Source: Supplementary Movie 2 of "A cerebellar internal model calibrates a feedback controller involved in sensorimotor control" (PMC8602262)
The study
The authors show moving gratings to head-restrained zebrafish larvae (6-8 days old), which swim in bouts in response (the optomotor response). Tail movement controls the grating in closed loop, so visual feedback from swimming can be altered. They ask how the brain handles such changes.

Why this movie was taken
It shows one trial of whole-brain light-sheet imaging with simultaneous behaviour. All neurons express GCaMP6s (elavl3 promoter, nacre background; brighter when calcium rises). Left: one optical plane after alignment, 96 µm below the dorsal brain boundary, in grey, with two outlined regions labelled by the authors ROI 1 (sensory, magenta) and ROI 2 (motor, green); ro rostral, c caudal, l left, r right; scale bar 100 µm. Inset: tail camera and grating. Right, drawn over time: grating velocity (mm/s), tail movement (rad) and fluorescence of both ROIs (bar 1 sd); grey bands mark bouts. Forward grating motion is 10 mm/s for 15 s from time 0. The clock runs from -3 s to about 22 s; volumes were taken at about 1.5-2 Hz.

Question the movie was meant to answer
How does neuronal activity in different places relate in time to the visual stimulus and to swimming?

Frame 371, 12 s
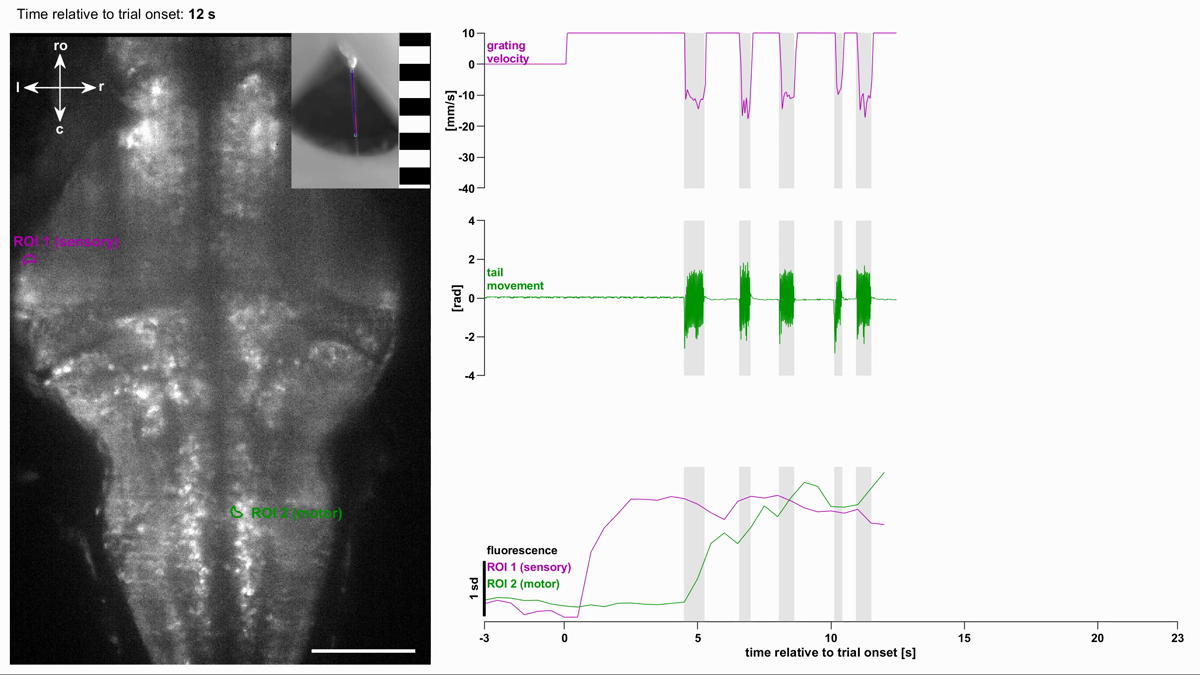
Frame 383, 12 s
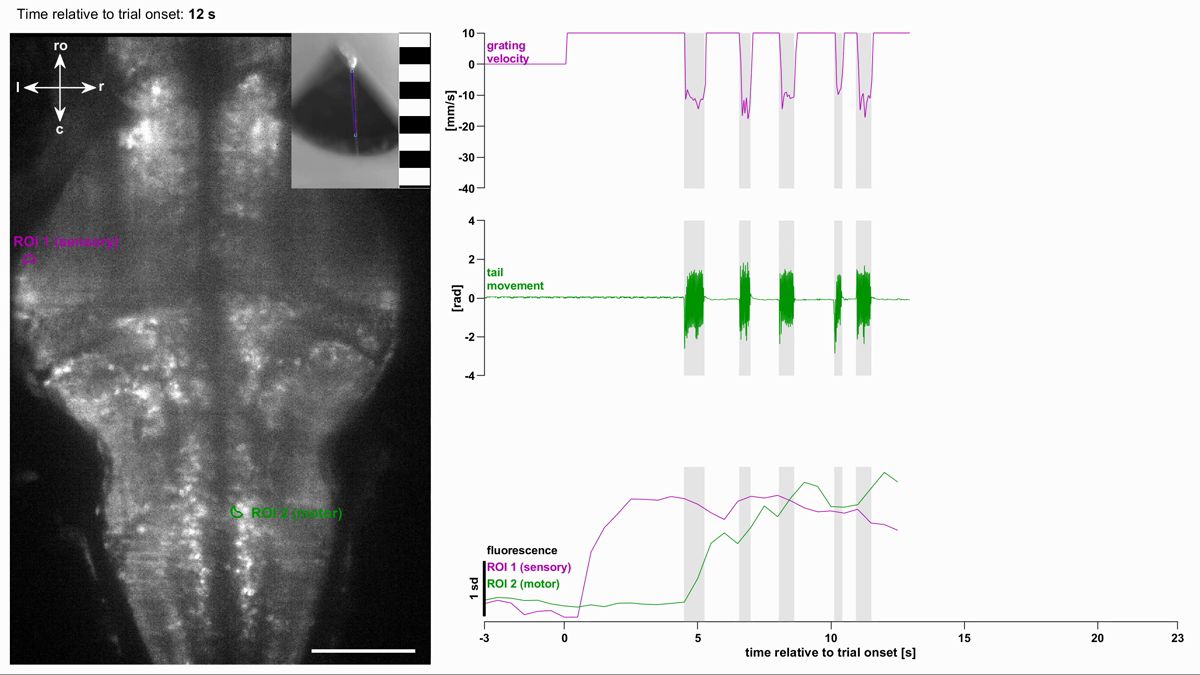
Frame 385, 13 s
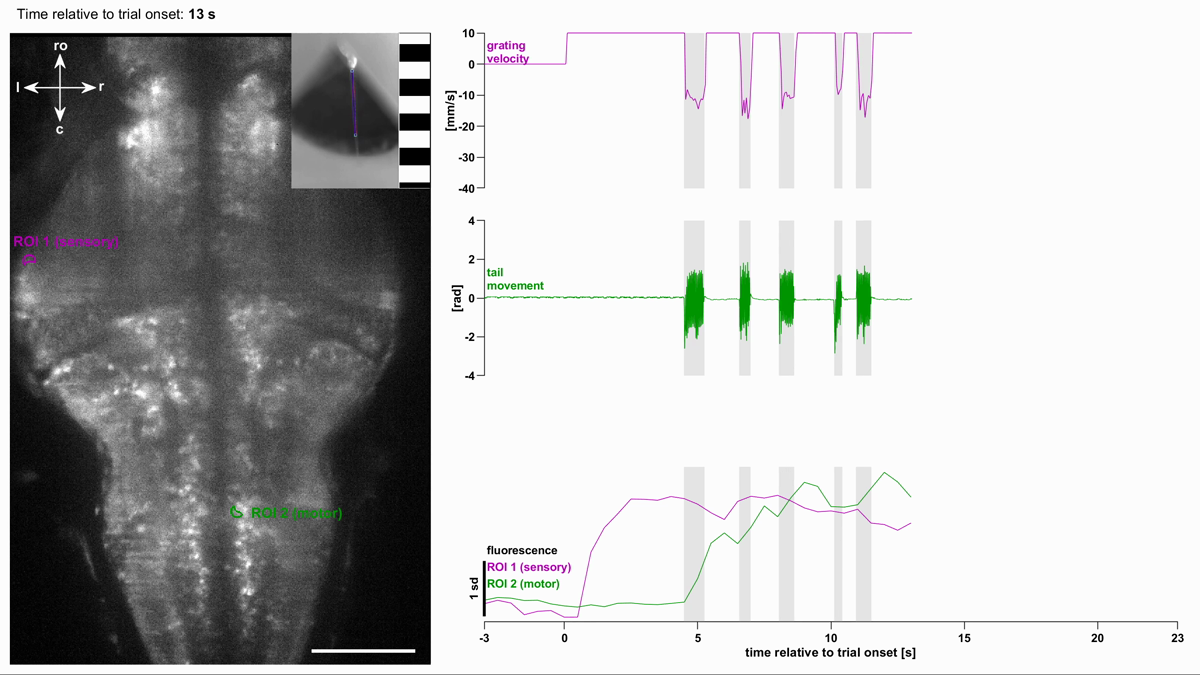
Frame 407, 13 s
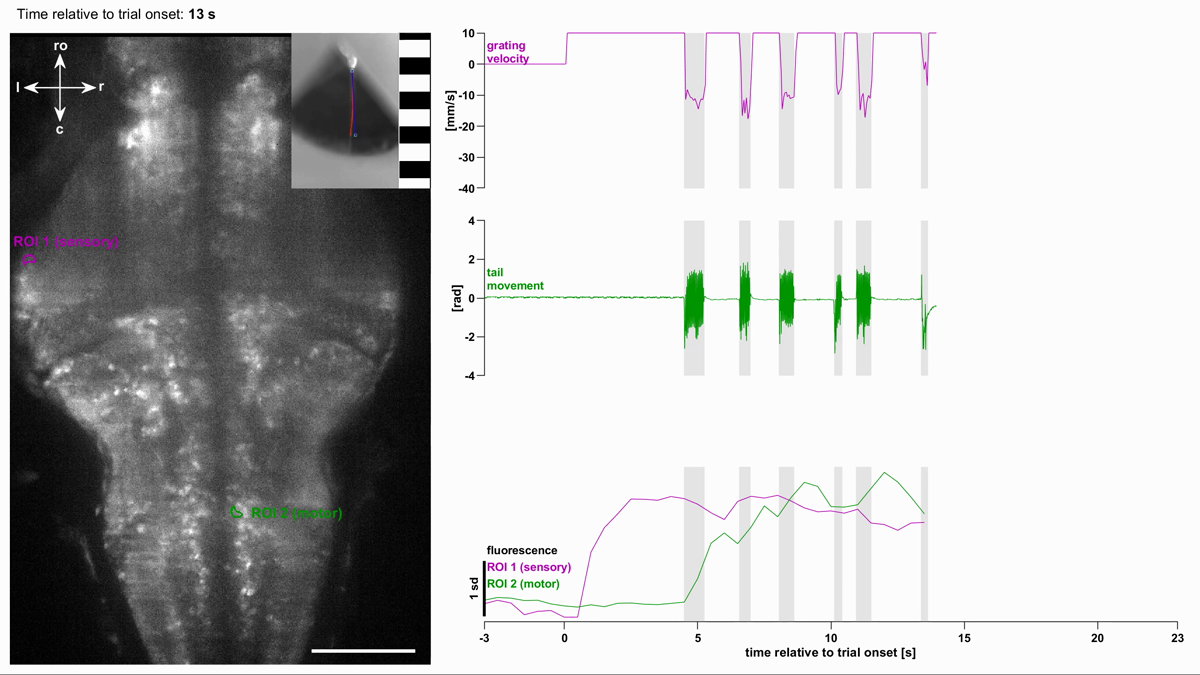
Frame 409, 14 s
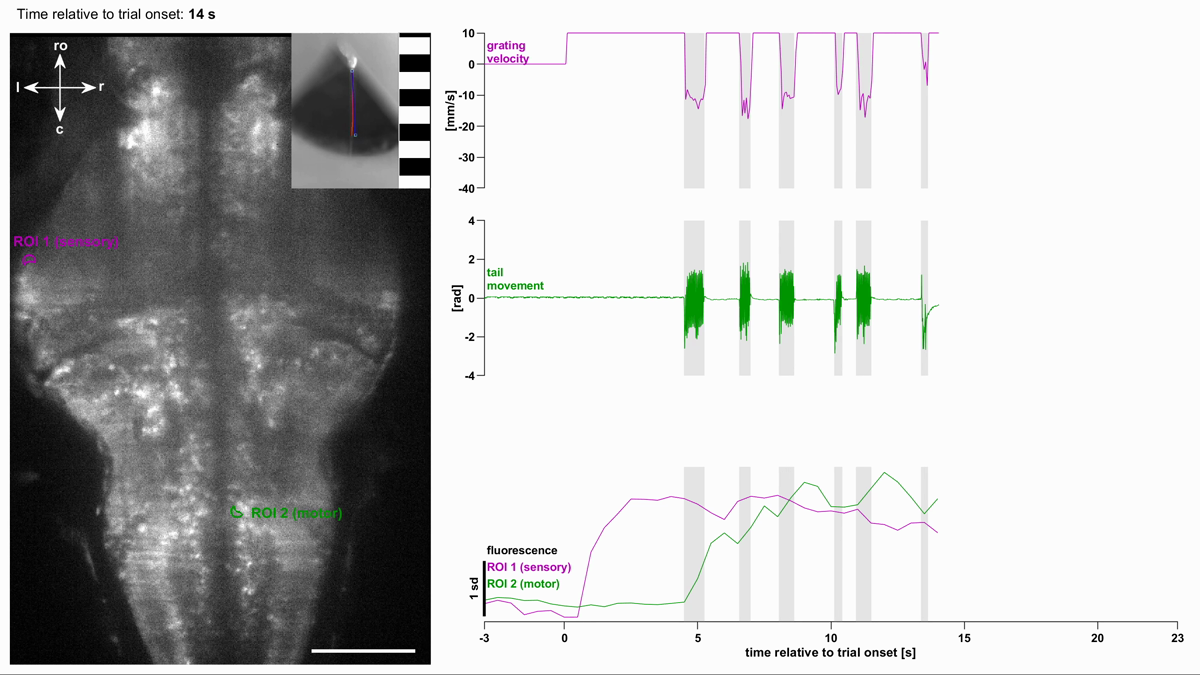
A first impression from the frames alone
Large lopsided tail bends recruit lateral caudal neuropil instead of the swim columns. Seen: after the bends at about 13.4 s, diffuse lateral signal by 14 s brightens more than after any earlier bout (about 40-50% of rest in the notes). The flanking columns, which lead in regular bouts, gain little. The lateral signal stays visible through frames 420-438 and fades over the following seconds. Inference: a different descending or ascending system (turn, struggle, or sensory feedback from a strained tail) is engaged, almost symmetrically although the bend was one-sided. The last bout had an equally large bend but did not repeat the pattern, so bend size alone does not explain it.

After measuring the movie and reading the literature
One lopsided tail bend lights lateral hindbrain flanks
In one of the seven tail movements of this trial, a brief one-sided flexion instead of a regular swim, the outer parts of the zebrafish larva's rear hindbrain brightened on both sides about twice as strongly as in full-length swims, on top of an ordinary response in the swim-related columns; the place fits a published map of struggle and escape cells.

This rests on one event among seven bouts, in one fish and one plane. Three tests it needs could not be run: a repeat of the same movement, an inert fluorescent channel, and a cell-type label.

A restrained larva swims in bouts to moving stripes. In six of seven bouts the tail beats to both sides, and the caudal hindbrain answers in a fixed proportion: columns beside the midline strongly, diffuse lateral tissue about a quarter to two fifths as much (ratio 0.23-0.40). In the sixth bout, at 13.4 s, the tail makes a one-sided flexion to about -2.5 rad, does not alternate, and relaxes over most of a second. In the next volume both lateral zones jump by 43 and 42 percent of rest, at least twice any other single-volume jump. The lateral/column ratio becomes 1.0-1.5, whichever decay constant is assumed.

The first reader was right about place, time and symmetry, but not that the lateral zones light up instead of the swim columns. Column drive (65 and 51) is close to that of bout 4 (59 and 60), which was equally brief. So the lateral response is added to an ordinary brief-bout response. Bout 4 also began with a large bend (-2.34 rad), and the last bout with a larger one the other way (2.96 rad); both then beat across the midline and kept the ordinary ratio. Neither bend size nor brevity explains the event; loss of alternation or the held posture might.

It is probably calcium. A lighting change would have raised the intervening columns equally, and the excess persists after the tail is nearly straight. Against this, there is a local shift of 0.35 pixel and a small loss of texture match on the right, though not on the left, so a slight tilt is not excluded.

The paper averages bouts together, and its motor maps cover medial and lateral hindbrain; I found no mention of this event. The nearest result I opened, Carbo-Tano and colleagues, places forward-swim V2a cells medially and escape or struggle V2a cells laterally in the medulla. The simplest inference is a single struggle-like flexion that engaged the lateral system. One feature does not match: their medial cells respond less in struggles. Sensory feedback from the held tail is a real alternative, since two volumes per second cannot separate command from consequence. What is left as new is small: one panneuronal, two-sided example during optomotor behaviour. Sorting the authors' raw bouts by shape would show whether it recurs.

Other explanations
1. Ascending sensory or proprioceptive feedback from the held, relaxing tail, about 25%. For: held posture is what distinguishes bout 6 from bouts 4 and 7; diffuse, bilateral signal. Against: most drive (52 of 70 left) falls in the first volume after the bend, 18 in the next while the tail is still off axis. Not separable from command at 2 Hz.
2. Axial motion or tilt of the caudal brain, about 10%. For: the shift and right-texture changes listed above, no inert channel. Against: left texture unchanged, and the excess lasts after the tail is nearly straight, fading to 8-14 points by 17 s.
3. Light-sheet or shadow change, about 2%. The columns lying between the two lateral zones rose only x1.04-1.12, the lateral zones x1.2-1.36.
4. A turn command as sole cause, about 5%. Published steering V2a cells are ipsilateral; here the step is near-symmetric (43 and 42 points). It could explain the column asymmetry (left > right in bout 6, right > left in bout 7), but bout 1-5 columns were also slightly unequal.
5. Arousal or futility state, about 3%: untested.

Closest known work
PMC10545542 (Carbo-Tano 2023), opened, nearest: head-fixed tail-free larvae, medullary V2a forward cluster medial, escape/struggle cluster lateral. Same: lateral position tied to non-swim movement. Differs: V2a only, movements during MLR stimulation; forward cells fell in struggles. Left as new: one panneuronal, bilateral example during the optomotor response, with columns at the level of a brief swim.
PMC6449080 (Insight on Pujala and Koyama 2019), opened: early-born hindbrain V2a cells serve escape and struggle, late-born ones slower refined swimming. The original paper was not opened.
PMC6134141 (Severi 2018), opened in passages: panneuronal hindbrain imaging in optomotor swimming; struggles excluded.
PMC12393609 (preprint), opened in passages: classes struggle, flips and swims during imaging; no medial/lateral medulla comparison in the passages read.
PMC4786674, not opened, abstract only: spinal CSF-contacting neurons respond to bending; a lead for rival 1.

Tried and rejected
- My own first reading that the columns are recruited less than usual: withdrawn, because bout 4 was under-counted by a short window; with a full window it matches bout 6.
- Peak bend size and bout brevity as explanations: against bouts 7 and 4.
- Light gain, display saturation, repeated frames: checks. Indicator saturation not excluded.
- Movie 3 search for lateral-dominant frames: uninformative.
- Searches on futility states and ascending afferents: no closer match.

